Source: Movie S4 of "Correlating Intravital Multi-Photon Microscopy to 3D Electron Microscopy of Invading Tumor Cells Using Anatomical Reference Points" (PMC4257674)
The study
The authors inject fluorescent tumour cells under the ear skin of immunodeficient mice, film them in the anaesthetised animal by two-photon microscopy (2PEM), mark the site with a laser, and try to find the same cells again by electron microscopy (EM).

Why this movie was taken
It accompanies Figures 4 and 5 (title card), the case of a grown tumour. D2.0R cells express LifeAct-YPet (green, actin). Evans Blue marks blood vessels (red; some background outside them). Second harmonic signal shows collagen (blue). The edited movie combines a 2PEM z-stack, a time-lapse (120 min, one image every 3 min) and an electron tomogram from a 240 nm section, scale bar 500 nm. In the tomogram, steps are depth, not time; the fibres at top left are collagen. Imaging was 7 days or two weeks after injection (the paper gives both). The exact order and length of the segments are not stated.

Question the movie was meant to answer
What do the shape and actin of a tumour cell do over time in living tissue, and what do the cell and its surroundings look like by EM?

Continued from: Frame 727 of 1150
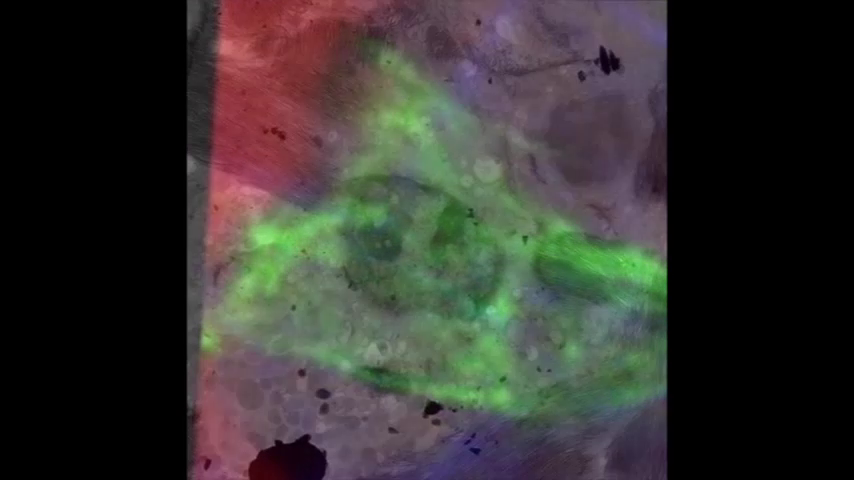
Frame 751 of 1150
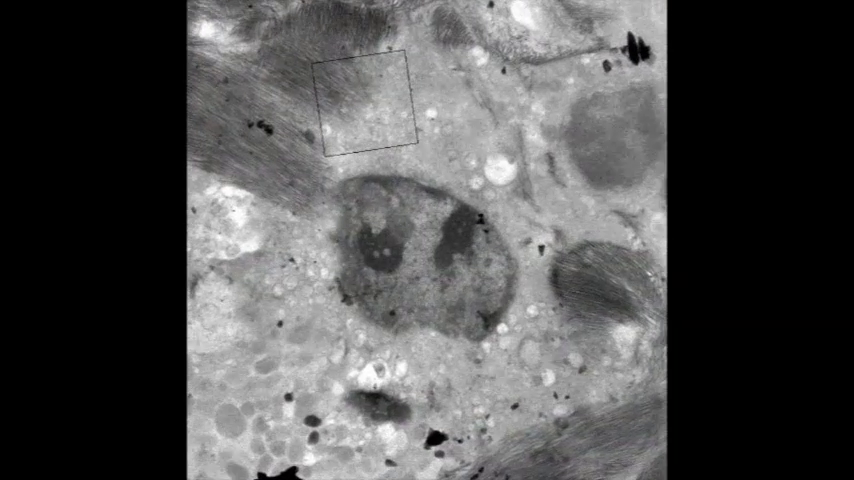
The tumour cell is now seen only as fixed ultrastructure: LifeAct-YPet, Evans Blue and the second harmonic signal fade out together as the overlay is removed, so no actin or collagen was lost. Its large nucleus holds two dense nucleolus-like bodies, which would suit active ribosome production, and vesicles crowd the surrounding cytoplasm.

Coarse fibril bundles lie on several sides of the cell. The bundle beside the thick LifeAct cable has the same texture as the collagen on the vessel side and ends bluntly against cytoplasm near the nucleus, so the cell seems moulded around it; cortical actin probably runs along it, as cells do when gripping matrix. No lumen or blood cells appear where Evans Blue overlapped the fibrils, so the dye there may have soaked the matrix or come from a vessel at another depth.

The outlined area, roughly 5 µm wide at the light-microscope scale, straddles the vessel-side collagen and the cytoplasm beside it. It overlaps the vessel-side half of the LifeAct fan, the part of the cell that was being remodelled in the last hour of filming. It is probably the site of the tomogram, where contact between this protrusion and the matrix can be examined.

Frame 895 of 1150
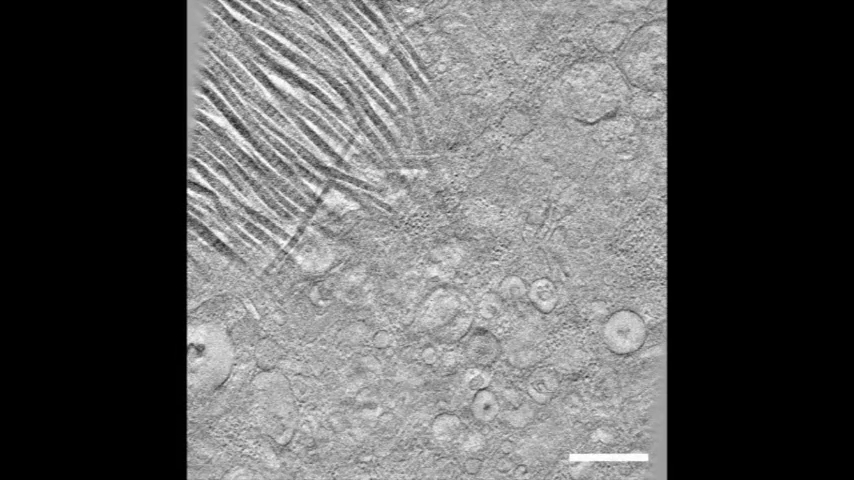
The tumour cell is fixed, so nothing moves here: the view zooms into the outlined area, on the vessel-side margin of the former fan, and becomes a tomogram, whose changes come from stepping through 240 nm of depth. At this site the cell lies against a bundle of fibrils roughly 50 nm thick, with regular cross-bands about 50 nm apart. The banding and a width far above that of actin filaments confirm the collagen reading. Collagen bands are known to repeat every 67 nm (PMC2894913), so specimen shrinkage or scaling probably makes lengths here read short; the same area also measures only about 3 µm by the tomogram's bar.

The bundle reaches farther over the cytoplasm in the later slice, so the cell–matrix boundary slopes through the section. That probably explains why no crisp plasma membrane separates them, and a dense actin layer is not evident either.

Just behind the fibril ends, the cytoplasm holds many round membrane-bound compartments, about 100–400 nm across by that bar, some with an inner vesicle or dense core, among ribosome-like grains. These are probably endosomes and lysosomes, suggesting active membrane traffic. They could be taking up matrix or recycling adhesion receptors, or delivering proteases, but their position cannot show direction, and no fibril is clearly inside one.

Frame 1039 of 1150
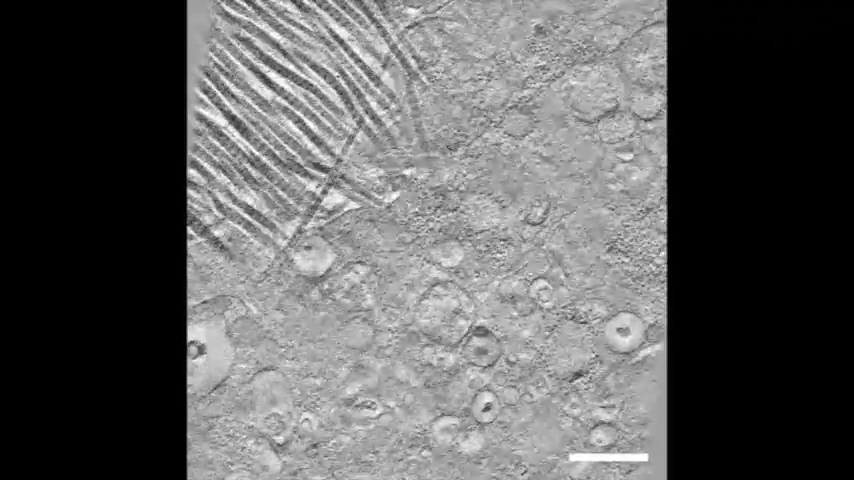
The tumour cell's surface slants under the collagen bundle. The fibril ends extend a further 0.7–0.9 µm over the cytoplasm, then draw back by a similar amount as the same depth steps run in reverse, so no matrix was built or lost. A shift that large within 240 nm of depth means the section grazes the boundary at a shallow angle, perhaps 15–20°, supporting the earlier reason for the blurred membrane. In the current slice a thin line does edge the cytoplasm beneath pale gaps at the fibril ends, and may be a stretch of plasma membrane.

A lone fibril crosses the bundle there, and a few short ones appear beyond its margin in other slices. They could lie in surface folds, but oblique cutting could give the same picture.

Round compartments stay close to the collagen as its margin shifts, including one about 270 nm wide with a dense inclusion beside the crossing fibril. Membrane traffic is therefore probably busy along this contact, but no fibril is clearly being engulfed, and secretion is not shown.

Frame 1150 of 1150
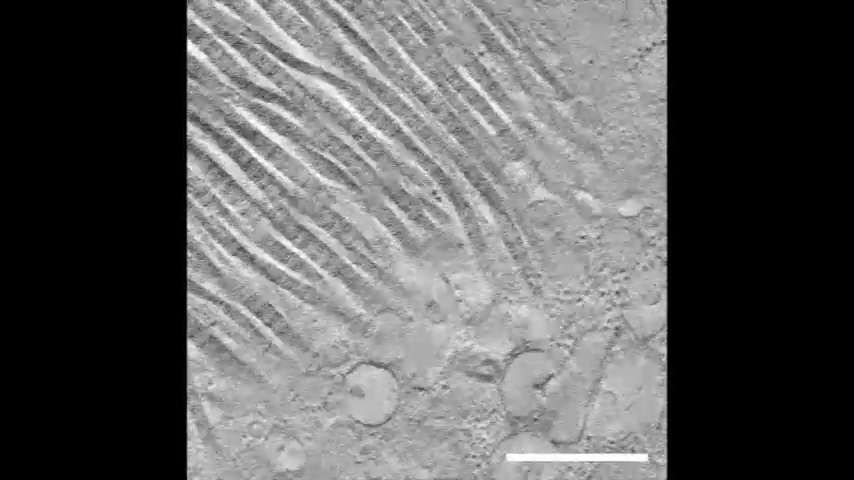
The fixed tumour cell probably meets its collagen with a finely folded surface, as higher magnification and further depth steps show. In some slices a lone, cross-banded fibril lies in a pale, sharply edged cleft at the bundle margin, and a thin line borders the cytoplasm under neighbouring gaps. This favours real membrane folds over the oblique-cut explanation alone, but the cleft is not clearly closed off, so it may be a groove gripping the fibril rather than uptake.

A compartment with a dense inclusion sits close by. Behind it, larger ones about 400 nm across hold inner vesicles, probably multivesicular endosomes. In the last slices the bundle again covers more cytoplasm, as a sloping boundary predicts, above rounded and tubular compartments. None holds an identifiable fibril.

Together with the time-lapse, this suggests a cell that reshapes its edge while staying against collagen: the tomogram site overlaps the margin of the fan that spread in the last hour. Attachment itself is not shown, since no adhesion structure is evident. Whether its membrane traffic digests matrix, recycles adhesions or secretes proteases would need molecular markers.

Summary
D2.0R tumour cells live scattered, some joined end to end, among collagen and branching vessels; the depth series finds them from about 12–14 µm to at least 80 µm. They hold their shape with cortical F-actin and edge cables, which probably carry tension between adhesions, and they reshape it by local actin growth and retraction.

From 3 to 102 min two cells, probably the pair seen at about 19–23 µm in the stack, kept their positions relative to collagen and the vessel to within about 1 µm. Between 9 and 27 min the cell beside the vessel grew a spike about 5 µm farther out, while its pointed end drew back about 3 µm and left a thread. By about 75 min the spike had become a branched fan, which then held, and from about 54 min the pointed end split and re-extended to its neighbour's tip. The neighbour's side process, about 9–10 µm long from the first image, thinned, shortened and forked. Shifting dark streaks and patches in the vessel fit blood flow throughout.

After fixation, EM showed the nucleus, many vesicles and cross-banded collagen bundles against a sloping, probably folded cell surface. The tomogram's site overlaps the margin of the fan; its changes were depth, stepped forward, back and forward again.

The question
The movie answers it partly. Frames 361–481 show two cells remodelling protrusions without migrating, which fits anchored probing. Focus drift and a reset of the field at 42 min weaken the smaller changes, two cells cannot represent the tumour, and the time-lapse shown stops at 102 min, although imaging lasted 120 min.

The EM part is clearer. Frames 727–751 place the nucleus, vesicle-rich cytoplasm and surrounding collagen within the light-microscopy outline, and frames 865–1150 show fibrils lying against, and probably within folds of, the cell surface. EM sizes are less secure: the outlined area measures about 5 µm by the light-microscope bar but 3 µm by the tomogram bar. Whether the cell touches or enters the vessel, and what its membrane traffic does, remains unanswered.

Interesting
1. The spike became a fan at the same site under the vessel's bend, roughly doubling its LifeAct-rich area between 42 and 75 min. Bundled actin may find a foothold before branched actin spreads from it. Moderately sure, since focus drift may exaggerate the fan. Test: faster volumetric imaging with Arp2/3 or formin inhibition.

2. The thick LifeAct cable follows a collagen bundle (frames 727–751), and at the fan's vessel side endosome-like compartments crowd near collagen clefts. The protrusion may grip fibrils and recycle adhesions or take up matrix there. The identity of the collagen is secure and its proximity fairly so; function and exact registration are not. Test: serial tomography with markers for integrin, MT1-MMP, lysosomes and cleaved collagen, plus labelled collagen uptake.

3. Across the opposite flank lie many packed, rounded bodies (frame 727), perhaps granules of a mast cell, which could influence leakage and matrix near the tumour. Low confidence; a fat-storing or secretory cell could look similar. Test: higher-magnification EM, and tryptase or KIT staining with cell counts near and far from tumour cells.

